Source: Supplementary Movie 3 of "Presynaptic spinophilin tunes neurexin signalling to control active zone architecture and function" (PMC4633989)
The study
The authors ask what the scaffold protein spinophilin (Spn) does at glutamatergic neuromuscular junctions (NMJs) of third-instar Drosophila larvae, using mutants, imaging and electrophysiology.

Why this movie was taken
It is an example recording from an assay of transmitter release at single active zones. The calcium sensor GCaMP5 (membrane-targeted, myrGCaMP5) is expressed in the postsynaptic muscle and its fluorescence reports release events. One panel; brighter colours on the dark purple background presumably mean stronger signal. The yellow outline is not explained; it probably marks the NMJ area. No clock or scale bar is visible. The caption says Spn mutant, spontaneous activity (no stimulation), 98 s. This is unsure: the main text cites Movies 3 and 4 as action potential stimulation (35 stimuli at 0.2 Hz, about 175 s), so the genotype and condition may differ from the caption. Many frames are repeats; the real frame interval is not known.

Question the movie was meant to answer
Where, when and how often do postsynaptic calcium signals appear at this NMJ during the recording?

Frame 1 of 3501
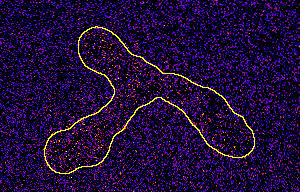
The muscle is at rest in this frame, with no glutamate release that its calcium sensor can resolve. The outlined, three-armed area is probably a branching stretch of motor neuron terminal, whose swellings (boutons) sit embedded in folded muscle membrane.

At fly NMJs generally, each bouton holds many active zones, each facing its own patch of glutamate receptors. When a vesicle fuses, glutamate opens these cation channels within about a millisecond and some calcium enters the muscle beneath. MyrGCaMP5, tethered to the muscle membrane, should turn that entry into a local flash lasting some hundreds of milliseconds, so a presynaptic event is read from the postsynaptic side. Spontaneous fusion of single vesicles should give isolated, irregularly timed spots; an action potential should make several sites respond together, though not every active zone releases each time. That difference should settle whether this terminal is stimulated. The genotype is probably control rather than Spn mutant, because exactly the same outline bounds the NMJ of Supplementary Movie 1, the control spontaneous recording.

Here the bright pixels are single and scattered, without the compact patch expected over an active receptor field. They are somewhat denser inside the outline, especially in the arm ends, probably because resting sensor fluorescence is higher there and adds noise, rather than because of release.

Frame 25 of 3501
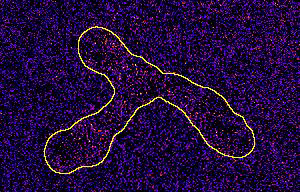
The muscle shows its first clear local calcium signal, most simply explained by one synaptic vesicle fusing at an active zone in the neck of the shortest arm, near the branch point. A compact patch of myrGCaMP5 signal is absent at frame 13, bright at frame 17 and back to baseline by frame 25. Neighbouring pixels brighten together, unlike the scattered noise.

Glutamate receptor channels probably close within milliseconds, so the decay should mainly reflect the muscle clearing calcium and the sensor releasing it. The patch probably exceeds the receptor field because calcium spreads through the folded postsynaptic membrane, with optical blur adding to its width.

The other arms stay at baseline, so glutamate acted locally while other release sites appear silent. One lone site fits spontaneous release, but a weak response to an action potential could look the same; repeated timing or simultaneous sites would tell them apart.

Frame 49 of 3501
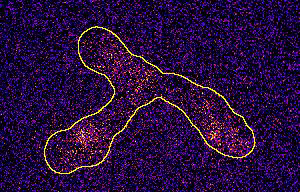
The motor neuron most probably fired an action potential here, because muscle beneath all three arms takes up calcium together. MyrGCaMP5 is at baseline at frame 37, but by about frame 41 strong patches lie in both longer arms, a weaker one sits nearer the branch point, and at least two more are in the short arm's neck and the junction. Raised signal covers about 40% of the outlined area. In the control spontaneous recording with the same outline (Supplementary Movie 1), coincident events never raised more than about a quarter of it, whereas a spike opens presynaptic calcium channels throughout the terminal almost at once.

The response is patchy: the branch stems and the short arm's tip stay dim, as expected if only some active zones release. The brightest patches may combine neighbouring sites. By frame 49 the signal has faded but outlasts baseline, probably because more calcium entered than in the earlier lone event.

This favours the stimulated condition, with that lone event probably spontaneous. If the movie spans 175 s at 0.2 Hz, the next synchronous response should come about 100 frames later.

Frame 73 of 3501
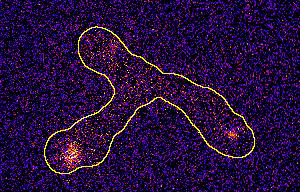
The motor terminal keeps releasing glutamate, but now site by site rather than in one volley. Muscle under the short arm's tip and one longer arm takes up calcium by frame 53. A different site, near the end of the other longer arm, follows at frame 65, and a small patch appears by frame 73 close to the tip of the arm that fired at 53. These onsets are too close together and too scattered for stimuli about 100 frames apart, so they most likely reflect spontaneous vesicle fusions.

These lone events do not explain away the volley at frame 41. Only one or two sites switch on at a time now, whereas the volley engaged all three arms at once, so the terminal seems to show both evoked and spontaneous release, as expected when spontaneous fusion continues between stimuli.

The frame-53 site in the longer arm overlaps the patch still fading at frame 49, so the same active zone, or a close neighbour, probably released again. Each signal appears within a few frames but fades more slowly; the frame-65 patch is dimmer and more diffuse by frame 73, probably as calcium spreads and is cleared. The weak new patch could be a smaller release or one caught while rising.

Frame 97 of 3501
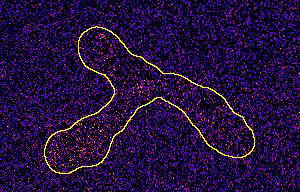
The terminal adds one more clear lone release and then falls quiet. Between frames 77 and 85 the muscle takes up calcium beneath a site in the longer arm that carried the small patch at frame 73. The new, much brighter patch lies nearer the branch point, so a different active zone probably released, most simply by spontaneous fusion while the other arms showed no comparably bright onset. It lies on the spot that lit in the frame-41 volley and again at frame 53, so one active zone, or a tight cluster of neighbours, has probably released three times within about 45 frames, once with the volley and twice alone.

The weak frame-73 signal is already spread thin by frame 77, which favours a small calcium entry over a release caught early in its rise, though a brief peak between these frames could be missed. Fewer open receptors or an out-of-focus site could explain it.

The frame-85 patch is almost gone by frame 89, whereas the site in the other longer arm stayed visible from 65 to about 79, losing roughly half its signal every six frames. That slower fade may reflect more calcium or a second fusion. By frame 97 the muscle is near baseline, so clearance has caught up with entry. A stimulus-timed volley, expected near frame 141, remains untested.

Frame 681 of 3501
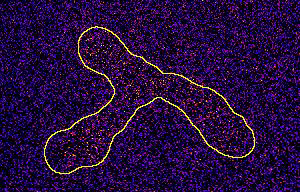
The motor neuron now fires on a regular beat, and the terminal answers each time as a whole. Muscle beneath all three arms takes up calcium near frames 139, 241, 343, 439, 541 and 643, each about 100 frames after the last and in step with the volley at frame 41. Independent spontaneous fusions would not keep such time, so the terminal is almost certainly stimulated at 0.2 Hz, which makes one beat five seconds and one frame about 50 ms. The caption's spontaneous condition does not fit.

The last of these volleys shows calcium entry at the end of one longer arm, in the short arm, around the junction and at several spots along the other longer arm. The mix of sites shifts from beat to beat: the short arm's end, dim at frame 41, responds at 139, 541 and 643 but little at 439, and the far end of one longer arm is strong at 241, 541 and 643 but weak at 343. This fits probabilistic release from a changing subset of active zones.

Between beats, single sites continue to release, for example an exceptionally bright event at one longer arm's end at 307 and one in the short arm's tip at 367; a weak signal there near 621 precedes the last volley. Residual calcium persists at frame 657 and is largely cleared by 669, leaving the muscle at rest by 681. The terminal shows no obvious exhaustion.

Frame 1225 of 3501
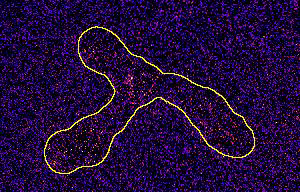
The motor terminal answers five more action potentials as a whole. Muscle beneath all three arms takes up calcium near frames 739, 841, 943, 1039 and 1141, keeping the beat of about 100 frames without a miss, so 0.2 Hz stimulation now looks secure and the caption's condition wrong.

At 1141 the far ends of both longer arms and the short arm's neck respond most strongly, while the stems stay dim, so functional release sites are probably unevenly distributed. Broad patches suggest neighbouring sites merging. The muscle is mostly cleared by frame 1153, and responses as large as the earliest ones argue against vesicle depletion so far.

Lone releases fill the gaps, at one longer arm's end at 685 and 997, in the short arm's tip at 865 and at the junction's edge near 1099. The short arm's tip also lights near 1147, within half a second of the spike, when delayed release is possible. At 1165, about 1.2 seconds after the spike, two compact signals appear, near the junction and midway along one longer arm, and have largely faded by 1177; these are more probably spontaneous fusions. Another release near the junction at 1219 leaves the faint patch still visible at 1225, so that patch is calcium being cleared rather than a small new release.

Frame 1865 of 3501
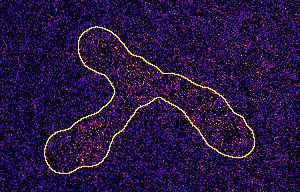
The motor neuron keeps firing on the beat, and its terminal still answers strongly about halfway through the recording. Muscle beneath all three arms takes up calcium near frames 1243, 1339, 1441, 1543, 1639, 1741 and 1843, seven consecutive beats of about 100 frames. The muscle is quiet at 1829, just before the last of these.

At that volley the short arm's neck and junction and the longer arms' ends respond again while the stems stay dim, which supports an uneven distribution of effective release sites. There is still no obvious depletion, as expected if five-second gaps let release sites refill.

Between volleys, lone signals appear in the short arm's tip near 1769, at one longer arm's end at 1777 and near the other's end at about 1805, probably from spontaneous fusion. That last site is weak at 1801 and much brighter at 1807, which could be a small release followed by a larger one. It coincides with a patch in the next volley, so one active zone, or close neighbours, may support both release modes. Residual calcium at 1853 is mostly cleared by 1865.

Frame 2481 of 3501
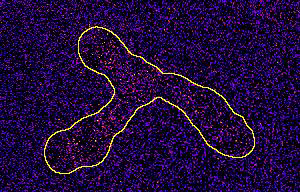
The motor terminal still answers every action potential as a whole about 70% of the way through. Muscle beneath all three arms takes up calcium near frames 1939, 2041, 2143, 2239, 2341 and 2443, six beats with none missed. Strength varies, with large responses at 1939 and 2239 and a smaller one at 2143, but without a steady decline, so this looks like chance variation in how many sites release rather than depletion.

At 2443 the ends of the longer arms dominate, while the short arm responds weakly. One longer arm's stem now shows a clear patch, and at 2341 a site near its base is among the brightest of all, so dim stems are a tendency: release sites there can respond, perhaps with lower probability.

Before the last volley, isolated signals appear in one longer arm (2385), near the other's end (2407), in the short arm's neck (2431) and, just before the spike, brightly in the longer arm that fired at 2407 (2437), probably spontaneous fusions. By 2455, about 0.7 seconds after the spike, both longer arms brighten again at single spots, so further vesicles have fused there, as delayed release or by chance, rather than calcium merely spreading. The muscle is near baseline by 2469 and quiet at 2481.

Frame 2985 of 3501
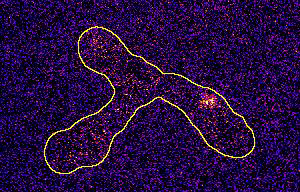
The motor terminal answers five more action potentials while releasing singly between beats. Muscle beneath all three arms takes up calcium near frames 2539, 2641, 2743, 2839 and 2941, still about 100 frames apart. The weakest, at 2743, is followed by stronger ones, so the terminal is not running down.

The 2941 volley is strong, brightest in the short arm's neck and at the ends of both longer arms, after a muscle near rest at 2937. By 2949 what remains is a broad, dim residue as calcium spreads and is cleared, and little is left by 2973.

Isolated signals follow one another at different sites: the short arm's neck (2901), the junction (2913), both longer arms' stems (2917 in one, 2925 in the other), then farther along the second arm (2973), in the short arm's tip (2977) and near the second arm's edge (2985). These are probably spontaneous fusions. The stem signals show that release sites there can act alone. The 2973 patch lies on a weak one at 2937, so one active zone or close neighbours may have released twice. The 2985 signal comes about two seconds after the spike, which favours spontaneous over delayed release.

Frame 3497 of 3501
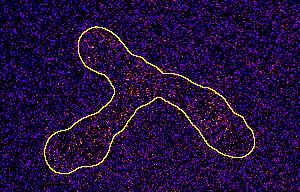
The motor neuron fires its last five stimulated action potentials, and the terminal answers each, near frames 3043, 3139, 3241, 3343 and 3439. The muscle is quiet at frame 3425, with only small lone signals by 3433, and then responds to the final spike with the largest calcium entry of any volley, beneath all three arms and strongest at both longer arms' ends. With the one at frame 41, this makes 35 volleys in a row, none missed, which matches the text's 35 stimuli at 0.2 Hz and not the caption.

The late volleys are as large as the early ones, so neither vesicle supply nor receptor response runs down at this rate. Much of the calcium is cleared by 3449, so clearance shows no obvious fatigue either.

Single sites remain active around the last volley: one longer arm's stem at 3413 and the edge of the other arm's end at 3421, then the short arm's tip at 3457 and the other arm's end again at 3461, near sites that lit in the volley. A signal at 3461, stronger by 3469, lies on the 2985 site, so that active zone, or a close neighbour, probably released again. These are most likely spontaneous fusions. The muscle ends at rest.

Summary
A motor terminal releases glutamate from many active zones, and each release lets calcium through receptors into the muscle beneath, where myrGCaMP5 reports it. Release took two forms here. In volleys, muscle beneath all three arms took up calcium together, raising the signal over roughly a third to two thirds of the outlined area. Between volleys, single sites or small groups acted alone (for example 17, 65, 85, 307, 1807, 3463), most likely by spontaneous vesicle fusion, and never raised more than about a sixth of the area.

There are 35 volleys, one near every 100th frame from about frame 41 to 3439, with none missed. That is the text's 35 stimuli at 0.2 Hz, so one beat is 5 s and one frame about 50 ms. Averaged over beats, the signal peaks within about two to three frames, falls by half in about 0.25 s more and is near baseline within two seconds. The last ten volleys are as large as the first ten, so release does not run down at this rate.

The caption is almost certainly wrong for this file. The outline is identical to that of Supplementary Movie 1 (control, spontaneous), which has no beat. Supplementary Movies 2 and 4 share a different outline; Movie 2, captioned as stimulated control, has no beat and 98 s length, while Movie 4 (stimulated Spn) has the same 35 beats as this one. The simplest reading is that the captions of Movies 2 and 3 were swapped, and that this is the stimulated control NMJ.

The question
The movie answers it for this NMJ. Where: calcium signals arose throughout the outline, most strongly and reliably in the outer parts of both longer arms, which responded in every volley; the short arm and junction responded in most, and the stems weakly and often not at all. When: volleys kept the 5 s beat, with irregular lone signals between. How often: 35 volleys, plus at least about 250 lone onsets in the gaps, nearly two per second for the whole NMJ. That count is a lower limit, because weak or brief events are missed and neighbours merge. The movie does not show what spinophilin does: it is probably a control, and one pair of NMJs with unknown display scaling cannot measure the difference.

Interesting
First, the responding sites change from beat to beat. Volley maps resemble one another only partly; one longer arm's end took up calcium mainly toward one edge near frames 541 and 643, and toward the other near 739 and 943. Active zones probably release probabilistically, with unequal probabilities along the terminal. I am fairly sure. Mapping every response onto Bruchpilot-labelled active zones would give each site's release probability.

Second, lone signals often fall where volleys do. One spot lit in the volley at 41 and alone at 53 and 85, and regions with large volley responses also tended to have more lone events, though this comparison is coarse. Other work disagrees: in one study spontaneous activity predicted an active zone's response to stimuli (PMC10030884), while super-resolution mapping found the two modes uncorrelated and physically separate (PMC8752601). I am unsure whether single active zones or close neighbours share the work here; super-resolution localisation of both event types would decide.

Third, stimulation may lower spontaneous release. From about half a second after a spike onward, lone onsets were about as common early as late in the interval, so signals such as 1165 and 2455 need not be delayed release, although release hidden beneath the volley itself cannot be seen. Yet lone onsets were roughly a third less frequent here than in Movie 1, probably the same NMJ without stimuli. Another study found spontaneous events about halved between stimuli and proposed that both modes draw on common presynaptic resources (PMC10030884). My confidence is low to moderate, since display scaling may differ between movies. Recording the same NMJ with stimulation on and off in alternating blocks, with raw intensities, would test it.

